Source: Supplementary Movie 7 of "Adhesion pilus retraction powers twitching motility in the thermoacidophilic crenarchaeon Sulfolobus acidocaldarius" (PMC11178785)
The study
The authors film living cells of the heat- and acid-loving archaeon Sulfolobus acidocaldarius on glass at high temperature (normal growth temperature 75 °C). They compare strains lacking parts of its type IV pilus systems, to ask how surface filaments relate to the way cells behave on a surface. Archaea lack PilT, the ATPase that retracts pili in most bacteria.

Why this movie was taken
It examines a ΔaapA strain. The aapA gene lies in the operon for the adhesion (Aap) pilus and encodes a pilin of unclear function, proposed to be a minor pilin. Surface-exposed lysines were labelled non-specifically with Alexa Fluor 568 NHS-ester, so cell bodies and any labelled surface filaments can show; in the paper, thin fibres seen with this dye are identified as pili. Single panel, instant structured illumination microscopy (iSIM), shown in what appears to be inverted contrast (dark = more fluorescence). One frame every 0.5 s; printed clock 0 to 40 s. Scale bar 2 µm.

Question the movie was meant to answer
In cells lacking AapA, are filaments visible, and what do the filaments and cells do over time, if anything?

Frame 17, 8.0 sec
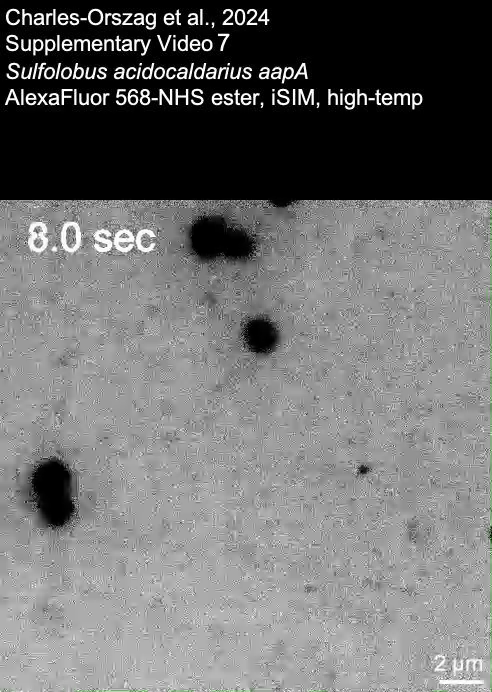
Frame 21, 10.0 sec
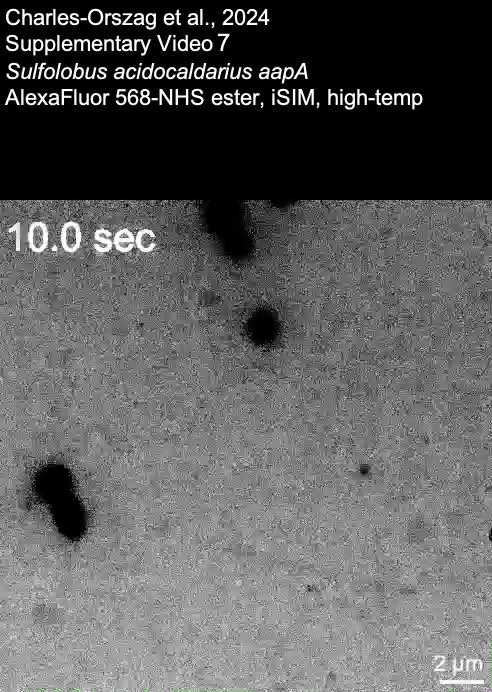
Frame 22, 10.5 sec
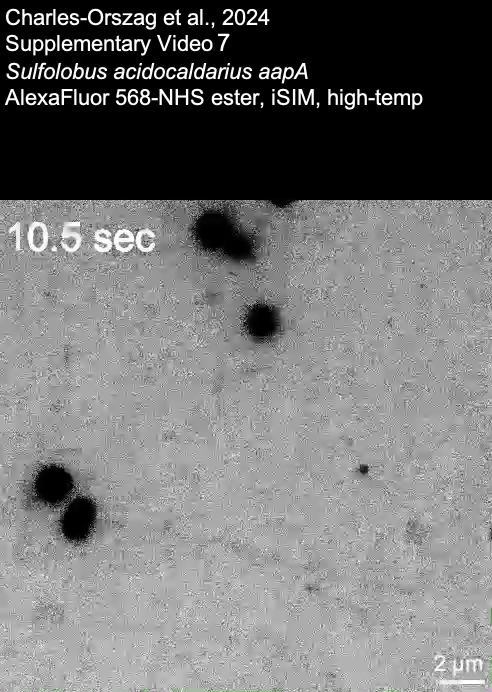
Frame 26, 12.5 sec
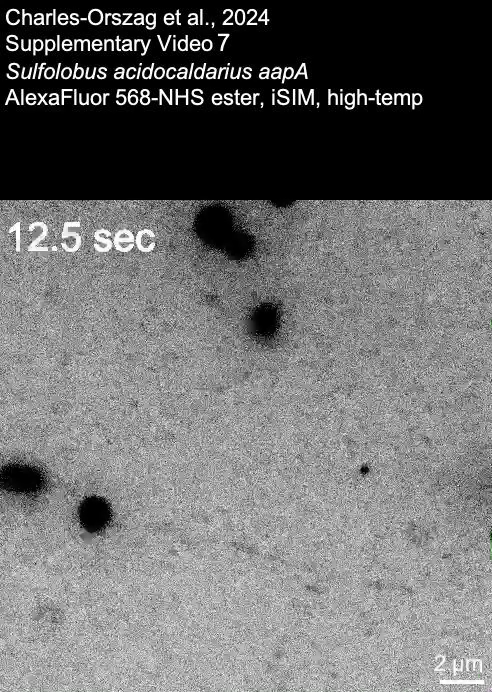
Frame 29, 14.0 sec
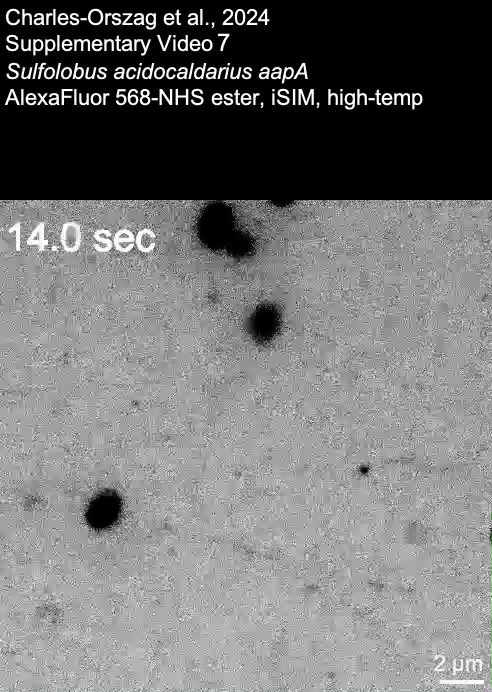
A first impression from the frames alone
The cell already advances at its final speed while still joined to its partner, and breaking free does not speed it up. Seen: the inner cell starts moving along the long filament's line at about 8 s, while it still touches its partner. By eye it covers roughly 1.1 µm from 8 to 11 s, about 0.35-0.4 µm/s. A notch opens near 10.5 s and the pair parts by 12.5 s. The pace then stays near 0.33 µm/s until about 37 s, roughly 9 µm without a clear pause or reversal. Inference: if a pilus is pulling, its rate hardly depends on load in this range, or the link to the partner was already slack. A stretched elastic fibre would be expected to recoil quickly on release and then slow. A steady pace before and after rupture fits a speed-limited, processive motor better, which matters because archaea lack PilT and this strain also lacks AapA.

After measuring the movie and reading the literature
Parting from its neighbour did not speed a cell
In one filmed event, a heat-loving microbe moving along a long surface thread did not speed up when it parted from its neighbour; it slowed a little and then glided steadily, and because the grip between the two cells is unknown this cannot tell us how its pulling engine responds to load.

Sulfolobus cells lacking the pilin AapA sit on glass; two touch, with a faint thread some 16 µm long running ahead of them. The first reader saw the inner cell start along the thread while touching its partner and keep its final pace after release, and inferred a puller whose speed hardly depends on load.

What went against this comes first. The pace is not unchanged. Comparing speed before and after release, the cell slows by 0.13-0.18 µm/s for release at 11-12 s, outside all 39 placebo breaks in its later glide; only a release set at 12.5 s falls inside them, in the shorter windows. It runs at 0.42-0.45 µm/s before 12 s and 0.347 after. The leading edge alone agrees. The early speed is inflated by a first 0.38 µm step that is mostly the cell swinging round its partner, in compressed frames. And there is little joined travel: the cell starts at 8.5-9 s, centres separate from about 9.5 s and the bridge lightens at 10.5 s.

What holds, in one of one event: no speed-up at parting, in a test that catches every two-fold speed-up but only about half of 1.3-fold ones; and a steady glide afterwards, with 57 of 57 forward steps, 10.2 µm in all and 0.063 µm scatter after parting. A fixed spot does not drift.

The partner may be drawn forward 0.2 µm and slip back, which would mean a loaded tether, but that is near the fitting noise.

The mechanism is untested. The tether force is unknown and fluid drag is only femtonewtons by estimate, so steady free gliding would follow from an ATP-driven motor or from passive disassembly alike; the authors leave this open. Recoil cannot explain 10 µm of even travel, but could add to the first seconds. That one pilus pulls is also inferred: micrographs show pili only up to about 7 µm in this mutant, 6-10 per cell.

The source paper shows apparently the same cell after parting (Supplementary Fig. 2c) and seven mutant speeds up to 0.38 µm/s, but not speed across a parting. Constant retraction speed at low force is known in bacteria, with force measured. None of five other movies gives a measurable repeat.

Verdict: an ordinary retraction-like glide with a small unreported detail. One event in compressed video cannot carry a claim about load.

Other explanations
1. Load-insensitive processive motor (reader's reading): ~10% that this event shows it. For: no speed-up at parting. Against: tether force unknown and perhaps near zero; at most ~1 s of joined travel, mostly rotation; speed did change, by slowing.
2. Elastic recoil: as the whole motion ~5%. For: slowing from 0.42-0.45 to 0.35 µm/s around release, the direction recoil predicts. Against: 10.2 µm, 57 of 57 forward steps, near-constant pace for 24 s more. As a minor early contribution (slack or stretch released over the first 1-3 s) it is possible, ~20%, and not separable from rotation.
3. Codec or fitting artefact as the source of the early excess, ~30%. For: held blocks in frames 10-20, tracker switch near 12 s. Against: leading edge gives the same slowing.
4. Convection or drift, ~3%. For: paper reports high convection flow. Against: fixed spot still, partner left the other way.
5. ATP-free pilus disassembly at a fixed rate: not separable from a motor here; the paper leaves this open.

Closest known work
Nearest: PMC11178785 (source, opened): same movie, same retraction-coupled glide, same speed range. Left as new: only the time course through one parting (no speed-up, modest slowing).
PMC4264779 (opened, passages): reports from gonococcal laser-trap work that retraction speed is constant at low force then falls to a stall; same idea as the reader's inference, but with force measured and in a PilT system.
PMC3691265 (opened, passages): N. gonorrhoeae single pili at 2 or 1 µm/s; M. xanthus monomodal 2.3 µm/s at 8 pN, switching modes at 30 pN; differs in domain and measured load.
PMC4263163 (opened, passages): P. aeruginosa slingshots ~20 times faster than pulling; the opposite outcome to no speed-up here.
PMC11178815 (Aap cryo-EM; abstract only, not opened).

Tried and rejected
Unchanged speed across parting: rejected by the placebo test, having been called insecure before it was run. Fixed-spot reference at a wrong position in a check (NaNs), corrected in a check. Two-disc fit at frame 26 failed. Drift rejected. Second arriving cell as speed control: five frames only, unusable. Movie 5 cluster release and Movie 10 partings as repeats: not measurable. One mistyped paper id unavailable.

